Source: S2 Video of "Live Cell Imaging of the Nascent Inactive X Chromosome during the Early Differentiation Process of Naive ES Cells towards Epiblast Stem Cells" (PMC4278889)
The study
The authors switch female (XX) mouse ES cells from 2i plus LIF to FGF4 plus Activin A medium, driving them towards epiblast-like cells, and use this to study the start of X chromosome inactivation in living cells.

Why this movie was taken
It belongs to the time-lapse series following the marker in individual cells over time and in relation to cell division. The cells are transgenic line Z8.1 (from HP3-10), expressing the PRC2 component Ezh2 fused to Venus from a BAC; they were mixed 1 to 3 with non-fluorescent parental cells. Grey levels show Venus; a local bright accumulation inside a nucleus is the authors' readout for a nascent inactive X chromosome. Single panel, wide-field, 40x; the matching figure stills are maximum projections of Z-stacks (10 planes, 1.2 µm steps). One frame every 12 min; the printed clock (hours:minutes) runs from 00:00 to 11:36, with 00:00 at 50 h 50 min after the medium switch. Scale not stated.

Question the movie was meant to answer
How does nuclear Ezh2-Venus signal, including any local accumulation, behave over time and in relation to cell division?

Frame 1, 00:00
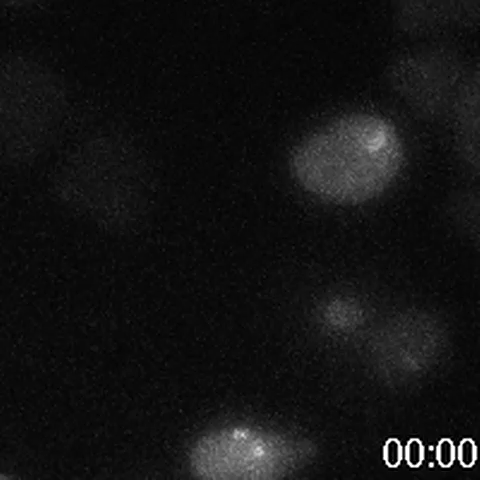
These XX mouse ES cells are leaving the naive state, when both X chromosomes are active, and are beginning to silence one of them. In work on other differentiating female cells, Xist RNA coats the chosen X and brings in PRC2, whose catalytic subunit Ezh2 deposits H3K27me3 and helps to stabilise silencing. Ezh2 also acts at many other genes, so Ezh2-Venus should fill the nucleus diffusely and concentrate further only where PRC2 gathers on one chromosome territory. The movie asks whether that enrichment persists, and what becomes of it when chromosomes condense, segregate and decondense at division.

About 51 h after the medium switch, some cells appear to have reached this step. The large oval nucleus is in interphase, with Ezh2-Venus throughout and one compact, curved, partly ring-like accumulation near its edge, the pattern expected of a nascent inactive X. The nucleus at the lower border carries two bright foci, which could be parts of one territory, two separate accumulations, or signal from overlapping nuclei. Its neighbours are much dimmer, perhaps through lower expression or lying out of focus, so a missing accumulation there is not informative. The dark areas probably hold non-fluorescent parental cells as well as empty space.

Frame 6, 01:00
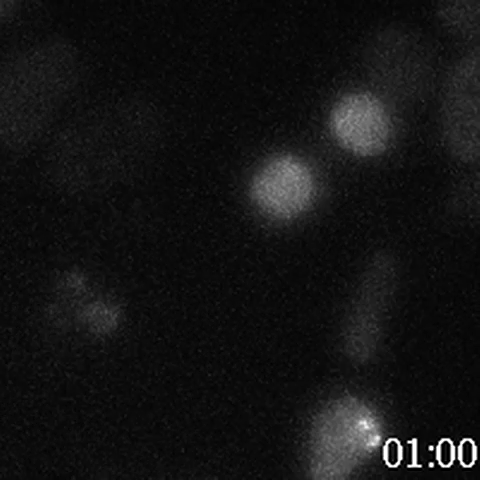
The cell with the large oval nucleus has divided, and its Ezh2-Venus accumulation disappeared before the daughters separated. The accumulation was weaker but present at 00:12 and gone by 00:24, when the signal became round and diffuse. Two bodies appeared by 00:48, so the first frame probably caught this nucleus in late G2. The diffuse stage, with a brighter haze around it, fits nuclear envelope breakdown and loss of the local Ezh2 enrichment. Whether Ezh2 left chromatin altogether is not shown: in other ES cells PRC2 stays on mitotic chromosomes (PMC7431861), while in female pre-B cells the mitotic inactive X keeps high H3K27me3 but no extra PRC2 (PMC12431858). Losing the focus therefore need not mean losing silencing. The daughters are now compact and brighter than at 00:48, consistent with Ezh2 concentrating in reforming nuclei, although 00:48 was also out of focus. Neither has a visible accumulation yet.

The lower nucleus stayed undivided and kept both foci while it moved and deformed. They spread apart when it elongated and came together when it rounded, which favours one flexible nucleus over overlapping nuclei, but not one territory over two.

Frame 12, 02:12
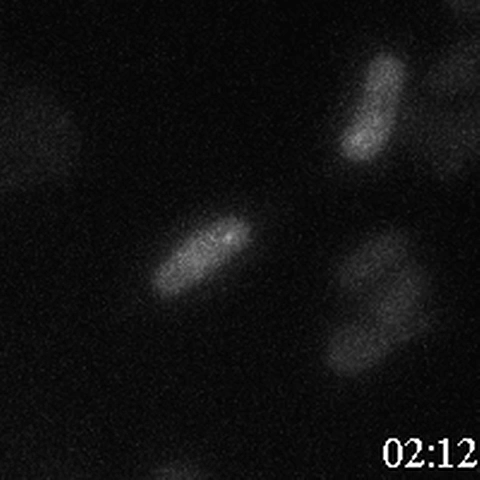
Both daughters are rebuilding an Ezh2-Venus accumulation in early G1, so its loss at mitosis was temporary. A small focus is faint in the lower daughter at 01:36 and persists from 01:48 to 02:12. In its sister, a brighter patch is convincing only at 02:00 and blurred by 02:12, so its timing is less certain. Ezh2 had filled both nuclei by 01:00, so local enrichment lags nuclear re-entry, reaching detectability about an hour after the daughters separated. Probably Xist on the same inherited X recruits PRC2 again, perhaps helped by retained H3K27me3 that PRC2 can bind, though Venus alone identifies neither the chromosome nor the mechanism. The foci are still smaller and weaker than the mother's, as expected if recruitment is incomplete.

The daughter nuclei also stretch from round to rod-like as they separate, probably because the cells are spreading or migrating. The nucleus with two foci kept them at 01:12, then left the field, so its fate is unknown.

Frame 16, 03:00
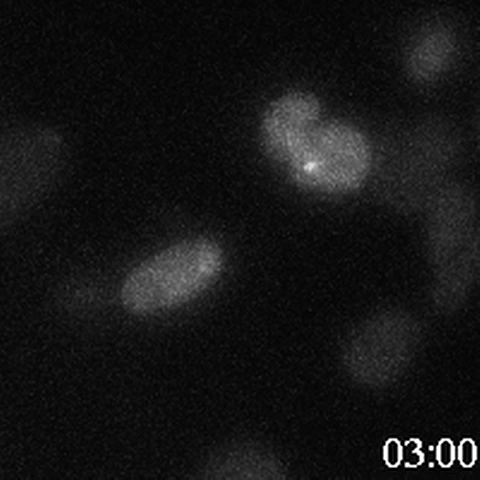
Both daughters have an Ezh2-Venus accumulation of similar contrast at 02:24, so both have recruited PRC2 again; only afterwards do the foci look unequal. In the upper daughter the earlier blurred patch resolves into a distinct focus by 02:24 and strengthens to 02:48, so the uncertain patch at 02:00 was probably real. About two hours after separation, PRC2 is probably gathering on more of that chromosome as Xist spreads. The lower daughter's focus is weaker at 02:36 and 02:48 and barely distinguishable at 03:00. Having been as clear as its sister's at 02:24, it has more likely changed depth or orientation than lagged in recruitment. Both foci lie in the nuclear ends facing the sister, as if the territories kept mirror-like positions from mitosis.

The upper daughter's nucleus rounds by 02:48, while its sister's thins and then broadens, consistent with cell shape pressing on the nucleus. A third Venus-positive body lies against the lower daughter at 02:48, and one lies against the upper at 03:00. This could be one moving cell or remnant or two different ones; no daughter has divided. That overlap may brighten the upper focus, which was already distinct beforehand.

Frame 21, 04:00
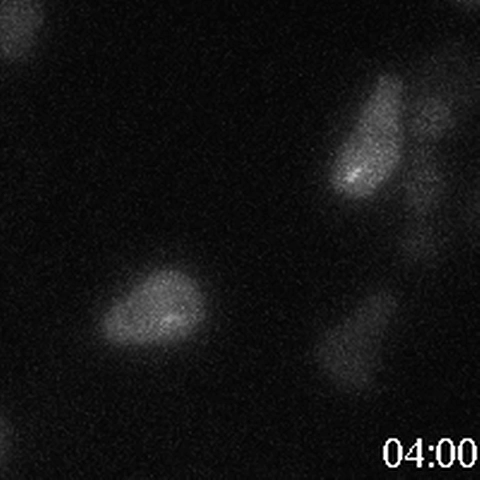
Both daughters now hold an Ezh2-Venus accumulation about three hours after separating, so PRC2 enrichment is re-established in each. The lower daughter's focus is a weak, drawn-out streak at 03:12, distinct by 03:24 and still visible as a short streak at 04:00. Its faintness at 03:00 was therefore not lasting loss, and territory orientation or focal depth is the likelier reason. The upper daughter keeps one focus throughout, also without its attached neighbour, so overlap did not create it.

The upper nucleus rounds by 03:24, then stretches into a teardrop by 04:00, probably as the cell changes shape or migrates. Its focus survives this and lengthens somewhat, suggesting enrichment bound to a deformable chromosome territory rather than a passing cluster of free protein. Its focus still faces the sister at 04:00, whereas the lower daughter's has swung toward the side of its nucleus, so the facing arrangement is relaxing as nuclei turn. The second lobe at 03:00 vanished within 12 minutes. It had added more than half as much Venus again without a second focus, so it was probably a separate, loosely attached cell or remnant rather than a deformation of this nucleus.

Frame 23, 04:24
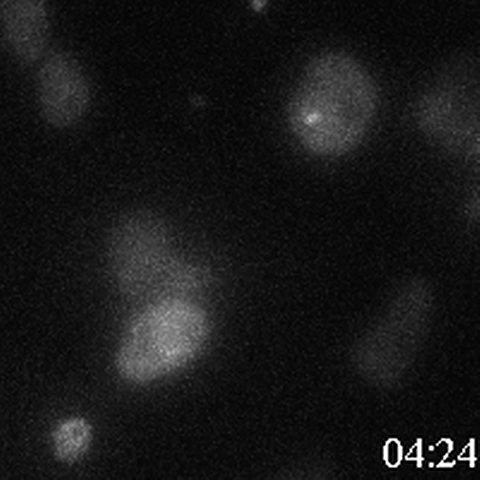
The upper daughter keeps its Ezh2-Venus accumulation while its nucleus is reshaped, which strengthens the view that PRC2 is held on one chromosome territory. The nucleus goes from teardrop through a lobed form at 04:12 to a broad oval at 04:24, and the short streak becomes a compact spot near the nuclear edge. The territory has probably turned or relaxed with the nucleus, so the smaller spot need not mean lost PRC2. The nucleus is also dimmer at 04:24 although it covers no more area than at 04:12, so focal depth explains this better than spreading of the same protein.

The lower daughter's accumulation is still detectable at 04:12 but only a weak, speckled patch at 04:24. A dim, two-lobed signal now lies against this nucleus, probably from one or two cells at another depth, and its haze could mask the focus; real weakening is not established.

A small, bright, ring-like body has appeared near the lower daughter. It could be a shrunken dying nucleus or a compact post-mitotic one, but no division was seen there.

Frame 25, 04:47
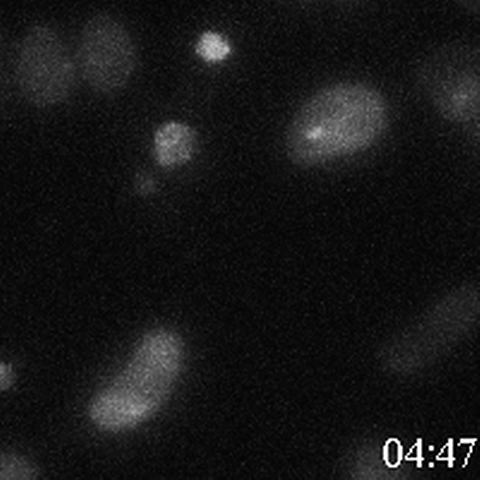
Both daughters still hold Ezh2-Venus accumulations nearly four hours after separating, so PRC2 enrichment is lasting well into this interphase. In the lower daughter a short streak is distinct again at 04:36, once the dim two-lobed haze has gone. That supports masking or focal depth, rather than lost PRC2, as the reason for its weakness at 04:24. By 04:47 this nucleus has bent, and a softer bright patch remains in its lower arm. The upper daughter's focus stays clear while its nucleus tilts and elongates, as expected if the enrichment moves with a chromosome territory. Cell migration or spreading probably drives both shape changes.

Several small, compact Venus-positive bodies now lie among the nuclei, one with a faint fragment beside it. Their abrupt changes of position between frames favour drifting, condensed remnants of dying cells over newly divided nuclei, although individual bodies cannot be tracked and death was not seen. A patch in the nucleus at the right border could be another accumulation, but is still too blurred to call.

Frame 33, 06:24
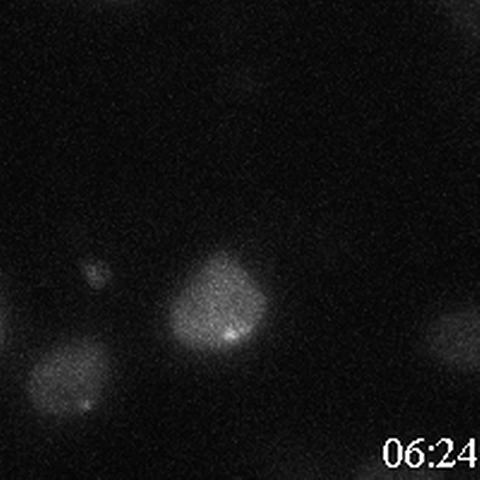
The lower daughter has kept and strengthened its Ezh2-Venus accumulation, now about five and a half hours after separation, so the weak frames around 03:00 and 04:24 were not failures to hold PRC2. The enrichment is a small spot at 05:00 and 05:24, a streak at 05:35 and 06:12, and a bright compact spot at 06:24. Its changing outline probably reflects the territory turning and deforming as the nucleus goes from rod to round, bends into a crescent at 06:00 and ends as a teardrop. From 05:24 it stays at or near the nuclear edge. In other cells the inactive X often lies against the lamina, with Xist binding the lamin B receptor, so tethering is plausible but untested here.

The upper daughter keeps a sharp focus to 05:12. By 05:24 all nuclei are displaced together, so it was carried to or beyond the edge of view by a shift of the field, not by its own migration or by losing its mark. A dimmer neighbour beside the lower daughter shows a small peripheral focus at 06:24, possibly another nascent inactive X. The nearby compact body never enlarges, which favours a dying-cell remnant.

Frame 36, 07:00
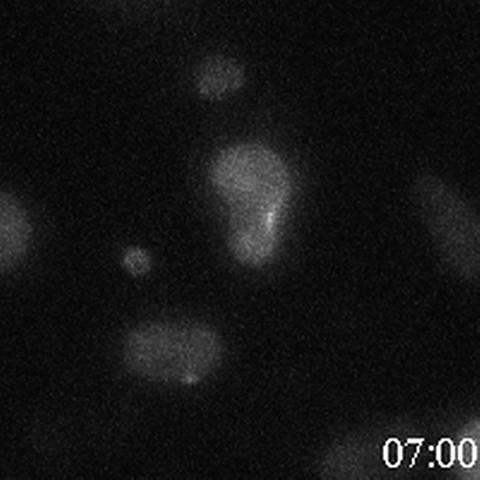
The lower daughter's nucleus appears to be squeezing through a narrow space while keeping its Ezh2-Venus accumulation. A tapered tip extends at 06:36, a waist separates two lobes at 06:48, and by 07:00 the leading lobe is the larger, as if nuclear contents were flowing forward. Unlabelled cells probably form the constriction as this cell migrates, though an overlapping nucleus could contribute to the two-lobed outline. Division is unlikely: the signal never becomes round and diffuse, and the single focus persists, unlike at the earlier mitosis.

The focus stays in the trailing part and stretches from a spot into a streak along the nuclear edge beside the waist, as expected if PRC2 remains bound to a chromosome territory that deforms with the nucleus.

The dimmer neighbour keeps its small peripheral focus in every frame while its nucleus goes from round to oval, strengthening the case for a second nascent inactive X. Its weaker focus could reflect lower Venus expression or less PRC2 recruitment.

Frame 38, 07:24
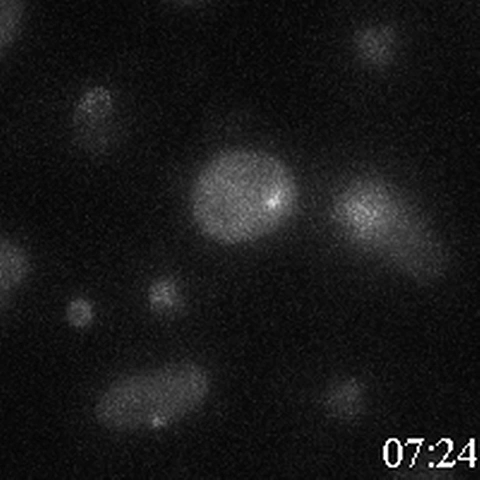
The lower daughter's nucleus has released its constriction in interphase, and its Ezh2-Venus accumulation has survived the recovery. The trailing lobe shortens to a blunt taper by 07:12 and is gone by 07:24, leaving one broad, round nucleus. This supports a single squeezed nucleus over two overlapping ones. Its cell has probably cleared a narrow gap or been freed by neighbours, letting the lamina and chromatin relax. The focus shortens from a streak to a compact spot by 07:12, then gains a short extension, as expected if PRC2 stays on a territory that recoils with the nucleus. It now sits slightly inside the outline, but in projection that does not show detachment from the lamina. Rounding alone does not signal mitosis here, because the focus persists.

The dimmer neighbour keeps its peripheral focus as its nucleus elongates, further supporting stable enrichment. A brighter, blurred signal now overlaps the elongated nucleus to the right, probably another cell at a different depth, and its broad bright centre is not a convincing accumulation.

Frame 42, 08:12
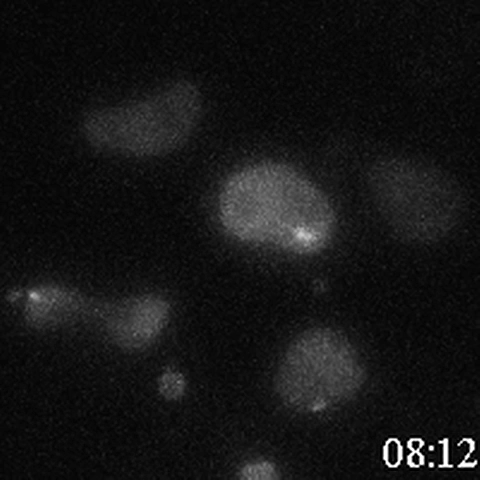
Three nuclei now carry a persistent local Ezh2-Venus accumulation, while others at the same stage show none, as expected if cells begin X inactivation asynchronously. The lower daughter keeps its enrichment more than seven hours after separation. Its nucleus flattens and becomes bean-shaped while the focus alternates between compact and elongated near the edge, with no sign of PRC2 loss. The dimmer neighbour's small focus also stays peripheral as its nucleus rounds.

A third nucleus, entering beside them, shows an edge focus at 07:48 and 08:00. By 08:12 two lobes joined by a faint bridge occupy its place, with a bright focus in only one. Squeezing through a gap is more likely than division, because no diffuse, focus-free stage appears, but a brief one between frames or two overlapping cells cannot be excluded.

The nucleus right of the lower daughter broadens without a visible focus once the overlapping blur has gone, supporting a separate source for that blur. Its weak signal could hide a small accumulation, so its X status is unknown.

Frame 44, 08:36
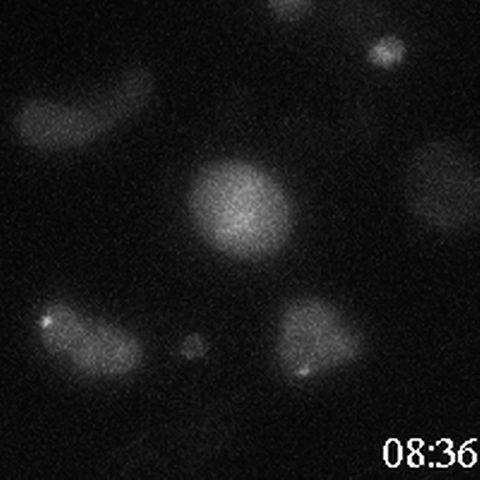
The lower daughter has probably entered mitosis, close to eight hours after it formed. Its nucleus has already contracted by about a third, rounded and brightened by 08:24, with the Ezh2-Venus accumulation still distinct beside a notch in the nuclear edge. By 08:36 the focus is gone and the signal is round and diffuse, with more haze around it. Its mother looked the same just before dividing, so the likely cause is again nuclear envelope breakdown, with the local PRC2 enrichment dispersing as chromosomes condense; how much Ezh2 stays on chromosomes generally cannot be seen. Foci in two neighbours stay sharp, which argues against a general focus shift, though this cell could have lifted out of focus as it rounded. Two daughters would confirm division.

The third nucleus favours squeezing over division. Its lobes lie further apart at 08:24 with no clear bridge, then form one waisted body by 08:36, still with a single focus at one end; two touching nuclei remain possible. The dimmer neighbour keeps its peripheral focus as its nucleus becomes triangular. The dim upper nucleus bends into a crescent without a visible accumulation.

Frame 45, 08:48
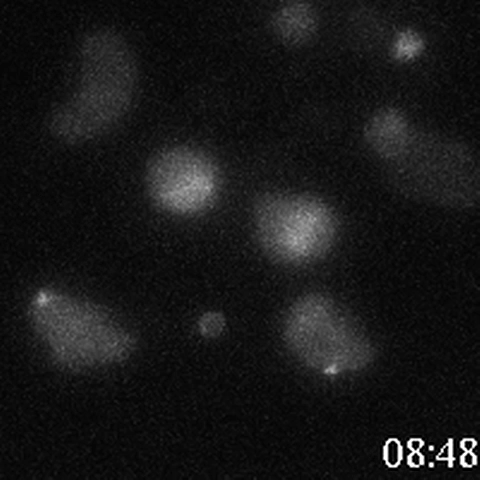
The lower daughter has divided, confirming that its Ezh2-Venus accumulation was lost in mitosis rather than to focal depth. Two separate, rounded bodies replace the single diffuse one, about eight hours after this cell formed, so the same lineage has now lost its focus at two successive divisions. Only 24 minutes separate the last visible focus from two daughters, so the local enrichment disperses rapidly, whereas rebuilding took about an hour last time. Each new daughter has a broad brighter region without a sharp focus. This could be Ezh2 returning to reforming nuclei or Ezh2 that stayed with the separating chromosomes; the soft outlines suggest that much is still dispersed. Whether both regain an accumulation will test whether the chromosome's marked state is inherited again.

The third nucleus has lost its waist and become one wedge with its focus at the narrow end, further supporting a single squeezed nucleus. The dimmer neighbour also keeps its edge focus as it elongates, so both interphase cells retain PRC2 enrichment while the mitotic cell does not.

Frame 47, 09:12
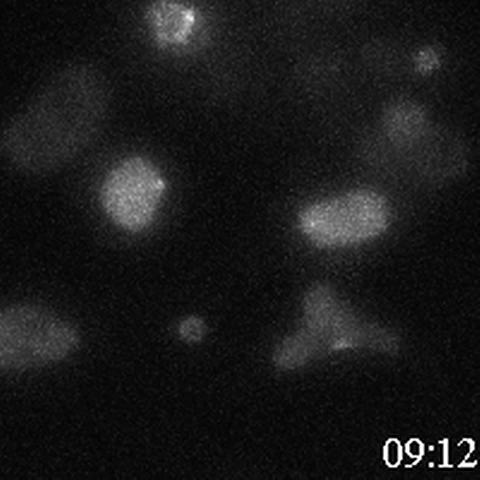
Both new daughters have already begun rebuilding an Ezh2-Venus accumulation, so the inherited mark has been re-established after a second division, and faster than after the first. By 09:00, 12 minutes after they were first seen apart, their nuclei are sharply bounded and each carries a small edge focus. Both persist at 09:12, the right daughter's as a smaller spot of similar contrast. The surrounding haze also shrinks, consistent with remaining Ezh2 entering the reformed nuclei. The roughly one-hour lag seen earlier is therefore not fixed. In female pre-B cells Xist is gone from the inactive X by telophase while H3K27me3 stays high (PMC12431858), so more retained H3K27me3 or quicker Xist return could speed recruitment. These nuclei also hold about 30% more Ezh2-Venus than the first pair did at the same age, and better focus could simply reveal the foci sooner.

The interphase nucleus below the right daughter bends, then becomes three-armed, probably moulded by unlabelled neighbours. Its focus stretches into a streak and ends in the notch between two arms. The wedge-shaped nucleus is leaving the field, taking its focus-bearing end out of view. A bright nucleus entering above shows another possible edge accumulation.

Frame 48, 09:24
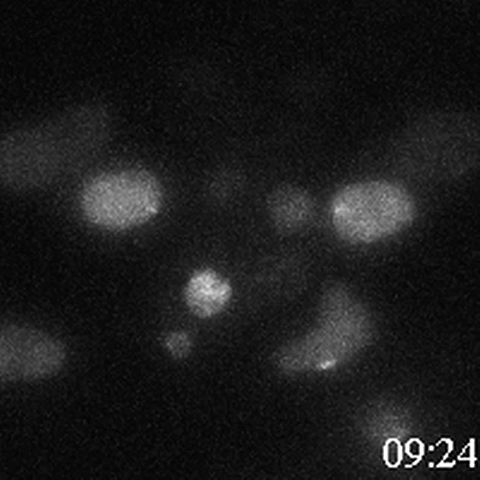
Both daughters hold their Ezh2-Venus accumulations in early G1. The right daughter's focus widens again at the same nuclear edge, back to about its size at 09:00, so a change of depth or orientation explains this as well as PRC2 gathering on more of the chromosome. The left daughter keeps a small edge focus as its nucleus reorients. The sisters have moved further apart, yet their foci lie on facing sides, as the first pair's did early in their G1. In other cells, sister nuclei often begin G1 with mirror-like chromosome arrangements, which fits inheritance of the same marked X.

The three-armed nucleus has withdrawn its right arm into a bent body, and its streak has shortened into a bright edge spot, probably as the territory relaxed.

The bright nucleus entering above has gone, and a similarly sized, mottled round body lies between the daughters. If it is the same object, it moved too far in 12 minutes for an attached cell, so the possible accumulation at 09:12 may have been uneven signal in a drifting, condensed remnant.

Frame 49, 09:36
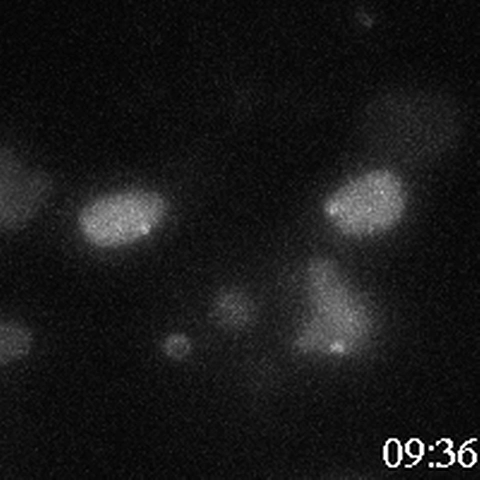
Both daughters hold their Ezh2-Venus accumulations about 48 minutes after they were first seen apart, at a stage when the first pair had no more than a borderline focus, so re-establishment after this division does look earlier. The left daughter's focus remains a small spot at the nuclear edge. Its sister's patch sits as a compact spot in a newly tapered end of the nucleus, little changed in size and contrast. The foci still lie broadly on facing sides, suggesting that neither territory has moved far within its nucleus.

The bent interphase nucleus has filled out into a triangle, probably as pressure from neighbours changed. Its edge streak has shortened into a rounder spot without being lost, as expected for PRC2 bound to a deformable territory.

The bright mottled body is gone, with only a dim round one nearby, which fits a loose remnant drifting or leaving focus. The smaller ring-like body has barely moved, so it may be attached.

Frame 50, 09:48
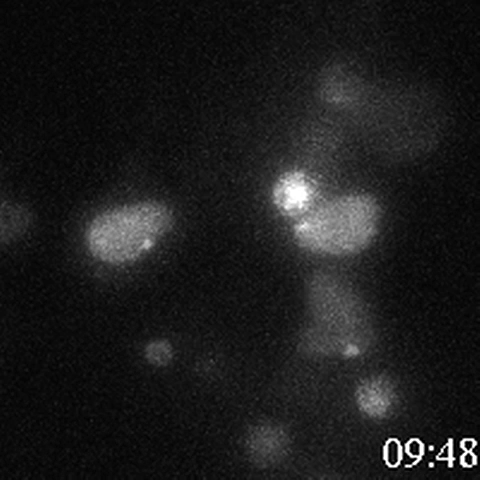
Both daughters have kept their Ezh2-Venus accumulations an hour after they were first seen apart, so PRC2 enrichment is now stable in early G1 in both cells. The left daughter's focus stays at the same nuclear edge. Its sister's nucleus has moved back toward it and become indented, yet its focus remains in the end facing the sister, so each territory is keeping its place as the cells migrate.

A very bright, rounded body now lies in that indentation, close to the focus. The focus was present beforehand, so the body's glare did not create it. The body is much smaller than the nuclei and arrived within 12 minutes with no division seen, as have other round bodies below, so it is probably another condensed remnant of a dying cell. It may be pressing on the nucleus, or only overlapping it.

The triangular interphase nucleus has dimmed overall while its edge focus stays sharp. That raises the focus's contrast, but nuclear spreading or depth could explain it without further PRC2 recruitment.

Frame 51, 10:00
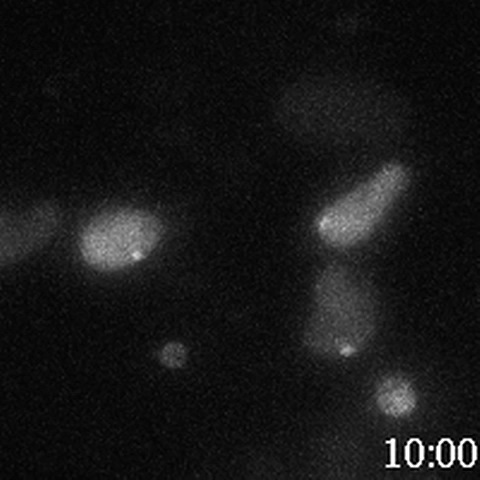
The right daughter's nucleus is strongly remodelled while its Ezh2-Venus accumulation stays in place, so PRC2 enrichment already withstands nuclear deformation little more than an hour after division. The nucleus goes from indented bean to club-shaped rod within 12 minutes, probably as the cell migrates or is squeezed by unlabelled neighbours. Its focus remains at the broad end facing the sister, now as a softer patch along the edge; a turned or flattened territory, or focal depth, could explain this without PRC2 loss.

The very bright body has vanished, which supports a loose remnant over an attached cell. The indentation has gone too, but the whole nucleus changed shape, so this does not show that the body was pressing on it.

The left daughter rounds into an oval and keeps a sharp focus at the same edge. The triangular interphase nucleus becomes pear-shaped, its focus still along its lower edge. A dim nucleus entering beside the left daughter shows no accumulation, but its signal is too weak to judge.

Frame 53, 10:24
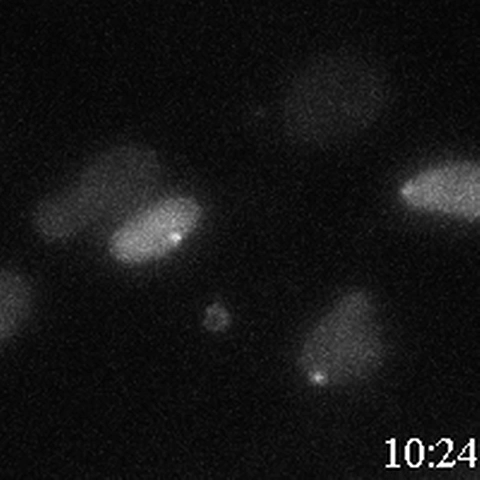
The sisters are migrating apart, and each keeps its Ezh2-Venus accumulation about 1.6 hours after they were first seen separate. The right daughter's nucleus goes from club to rod to a tapered wedge as it moves away and partly leaves the field. Its focus stays at the trailing tip, while the nuclear bulk shifts toward the leading end, probably as the cell pulls or squeezes forward. The focus is fainter by 10:24, but its size and focal depth could explain that. The left daughter elongates with its sharp spot still on the edge facing its sister.

The pear-shaped interphase nucleus tilts, and its focus swings along the lower edge while remaining roughly opposite the narrow end. Rotation of the whole nucleus explains this better than a territory sliding within it.

The dim nucleus beside the left daughter now looks two-lobed, through constriction or overlap, with no accumulation detectable. The small ring-like body shifted markedly after 10:12, weakening my suggestion that it was attached.

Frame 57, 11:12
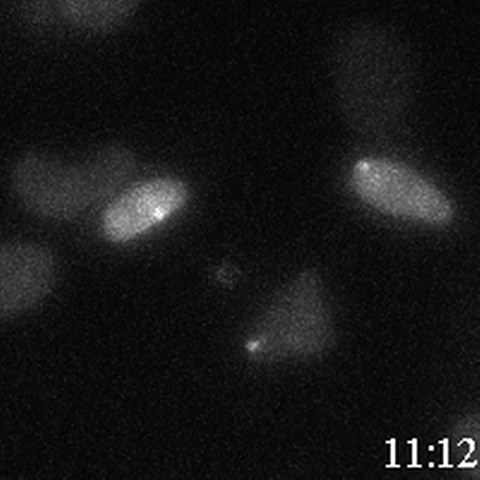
Both sisters hold their Ezh2-Venus accumulations about 2.4 hours after they were first seen apart, so PRC2 enrichment is stable in both. The right daughter's nucleus returns fully to view as an elongated oval. Its tip focus is soft at 10:48 but distinct again at 11:02 and visible at 11:12, so the faintness at 10:24 was not progressive loss. The left daughter's focus varies from a spot to a short edge streak at 11:02 and back to a compact patch, probably as the territory turns. Both foci still lie on facing sides. The sisters have stopped separating and are slightly closer, so the migration apart was not sustained.

The pear-shaped interphase nucleus becomes triangular, and its focus ends in a drawn-out corner. Local pulling or squeezing probably carries the territory with the nuclear edge, without dispersing PRC2.

The dim neighbour alternates between one broad outline and two lobes, leaving constriction or overlap unresolved. The small ring-like body keeps shifting and fades, which fits a loose remnant.

